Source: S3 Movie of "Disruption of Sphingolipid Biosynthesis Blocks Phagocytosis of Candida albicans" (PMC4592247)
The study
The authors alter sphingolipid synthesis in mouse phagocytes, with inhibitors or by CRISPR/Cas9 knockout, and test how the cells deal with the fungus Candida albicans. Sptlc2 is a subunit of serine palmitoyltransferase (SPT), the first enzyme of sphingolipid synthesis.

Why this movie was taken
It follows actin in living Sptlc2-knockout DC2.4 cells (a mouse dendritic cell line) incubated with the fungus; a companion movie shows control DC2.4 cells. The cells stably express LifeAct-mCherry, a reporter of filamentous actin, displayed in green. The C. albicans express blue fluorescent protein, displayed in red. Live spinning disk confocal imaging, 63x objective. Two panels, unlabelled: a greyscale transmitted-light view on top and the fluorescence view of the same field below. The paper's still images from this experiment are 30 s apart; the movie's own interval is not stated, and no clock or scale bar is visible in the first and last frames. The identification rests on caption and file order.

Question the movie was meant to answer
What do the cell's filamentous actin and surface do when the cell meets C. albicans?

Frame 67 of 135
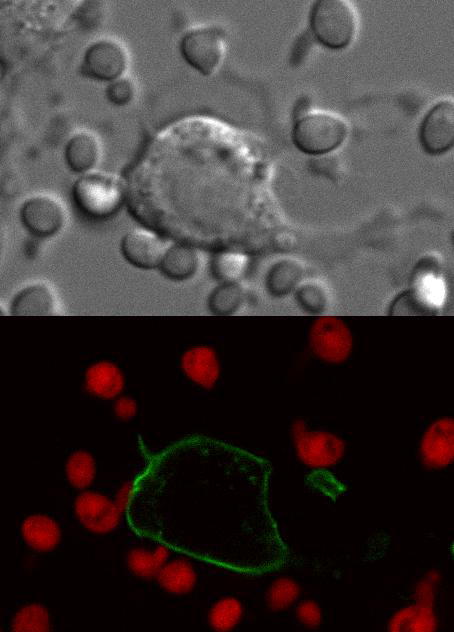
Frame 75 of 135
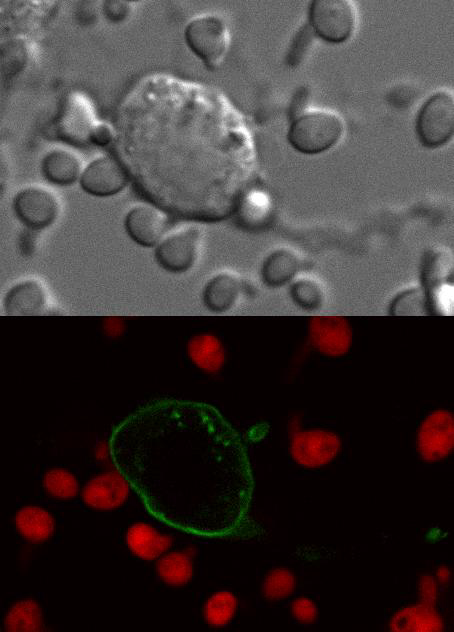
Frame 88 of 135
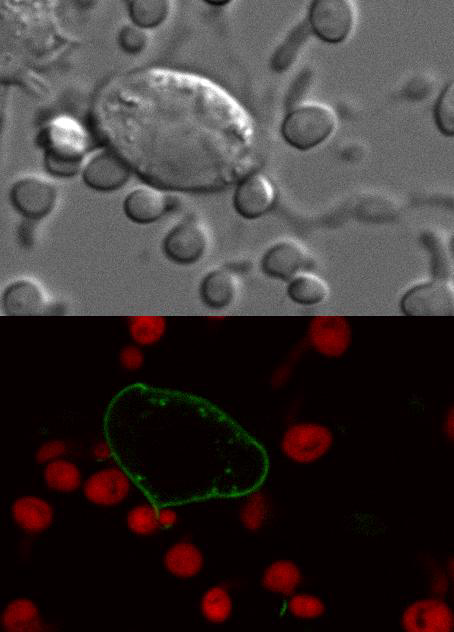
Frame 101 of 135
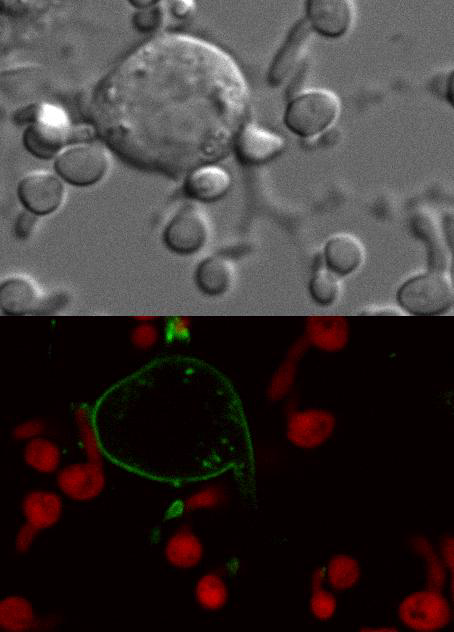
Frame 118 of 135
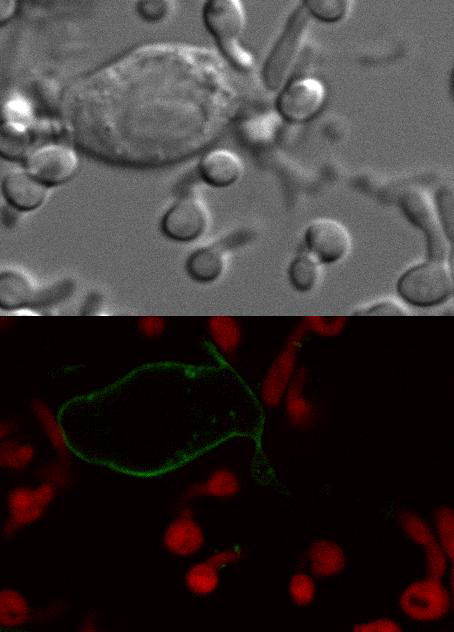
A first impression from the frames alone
An actin hook wraps much of a bud, then slips back to a tether instead of closing. Seen: LifeAct passes between mother and bud and lies on the bud's far side while the cortex lies on its near side (frames 88-92). By frame 96 the hook is reduced and the corner has narrowed. By frames 100-101 only a thin tether and a separate LifeAct body remain. Established: a phagocytic cup normally advances until its rims fuse. Inference: cup initiation and extension work here, but holding or closing the cup fails. That is a more specific defect than poor actin assembly. The bud's rotation, its bulky attached mother, or an out-of-plane rim could also explain the failure.

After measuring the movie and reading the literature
Immune-cell actin strand hooks yeast bud, then loses it
In one movie, a mutant dendritic cell hooked one budding yeast at its neck with a thin actin strand and curled partly around the bud, but the yeast tipped over and came free after about three to four minutes, much as amoebae are known to release budded yeast at the neck.

The tests that would decide the cause cannot be run here: stacks over time, many cells, a rescue. The count is one cell, one movie, and one hook followed to its loss.

For that event the first reader's observation holds up. A spike leaves the underside of the Sptlc2-knockout cell at frames 77-80 and touches a budded Candida. The yeast comes 18 px closer in frames 84-88, while its neighbour ends where it began, with jitter up to 6 px. From frame 89 an unbroken LifeAct strand passes through the mother-bud neck and turns beneath the bud. LifeAct lies on 67-88% of the in-plane bud rim in frames 89-94, of which about 33% is ordinary touching cortex. It falls to 21% by frame 96 and zero by frame 100; a free yeast scores zero. At the inferred 30 s per frame, the wrap lasts about three to four minutes.

The stills hid how the target moves. The mother leaves the focal plane at frames 89-91 and swings from the bud's left, over it, to its right. Until frame 95 bud and strand stay 10-12 px apart; from frame 96 they separate to 16-30 px. So the bud also leaves the hook. Far-side actin falls one frame before separation, too close to give an order. The cell touches the same yeast again in frames 123-135.

The interpretation is only partly supported. Extension begins and neither of two bud hooks is seen to close. But the second hook, still present at frame 100, was not seen lost. One plane cannot show a cup rim. The actin is weaker than in the control, whose cup saturates and surrounds a yeast within three frames, though display scales may differ. Poor assembly is therefore not excluded. The control cell also drops one of four contacts, while engulfing one and holding a mother-bud particle in an intense ring to the end. No genotype difference can be claimed.

The paper says knockout cells rarely complete a typical cup, and Fig 6D shows an earlier episode of this movie. The neck hook was not found in what was read. Dictyostelium cells stall at the neck of budded yeast and release it. Sptlc2-knockout macrophages assemble actin at contacts but often fail afterwards, with actin persisting rather than fading.

I conclude that this is a real example of a known kind: incomplete, neck-directed engulfment of one budded yeast. What is seen is hook, tipping and separation; the role of the knockout is untested.

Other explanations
1. Weak actin assembly or binding (the paper's view). For: hook peak 138 against a LifeAct-pixel median of about 37 (about 3.5x); control cup 254, saturated, against about 34 (at least 7x), going from 0.25 to 1.00 of the rim in three frames. Against: some wrapping did proceed. Display scaling may differ and the control target was larger. About 45% as a contributor; not excluded, so 'more specific than poor actin assembly' is not supported.
2. Target geometry: neck, small bud, bulky mother tipping. For; PMC3022777. Against: the control cell held 1 of 1 mother-bud particle in an intense ring to the movie's end, frames 101-110. About 50% as a main factor.
3. Hook closed or persisted out of plane. For: parts lie at other heights; LifeAct blobs persist beside the yeast at frames 100-110. Against: this yeast is outside the cell to frame 120 in transmitted light and to 135 in fluorescence. Closure about 5%; persistent out-of-plane contact about 30%.
4. Ordinary probing that any cell drops. For: the control drops 1 of 4 contacts (frames 96-99, coverage to 0.33, maximum 73). This is what the first reader listed as refuting, though n is too small. Against: shorter and less wrapped. About 35%.
5. Noise, drift or bleaching: under 3%.

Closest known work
PMC3022777 (opened, passages), nearest: Dictyostelium with budded yeast; actin gathers at the mother-bud neck, the cup stalls, may retract, and the particle is released. Same: stall at neck, partial wrapping, release. Differs: amoeba, budding-arrested Saccharomyces, cup over one lobe first. Left as new: one such event in a mouse Sptlc2-/- dendritic cell with Candida, begun by a thin strand and ending with the yeast tipping over.
PMC7858061 (opened, passages): Sptlc2-/- RAW264.7 with LifeAct; actin assembles at contact but uptake fails in 47% (M. marinum) or 40% (zymosan). Same gene and probe, and a step after initiation fails. Differs: actin persists at failures; no bud neck.
PMC3791455 (opened, passages): macrophage filopodia hook bacteria and a lamellipodium lifts them; succeeds, bacteria.
PMC2991294 (opened, passages): cups can stall near half engulfment; shape and orientation matter.
PMC5897098 (abstract only): stable actin cuff on Candida hyphae.

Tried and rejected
Full closure in another plane: unlikely, since this yeast is outside the cell later. Drift: rejected as the cause of the approach, because the neighbour does not share it, though it jitters by up to 6 px. Bleaching or duplicate frames: rejected. Knockout-control comparison of dropped cups: not possible with one cell per genotype and different targets. Coverage as an engulfment score: limited, because touching cortex alone gives about 0.33. Order of hook weakening and escape: not resolved, one frame apart. Other knockout contacts (for example frames 60-66) were seen but not counted.

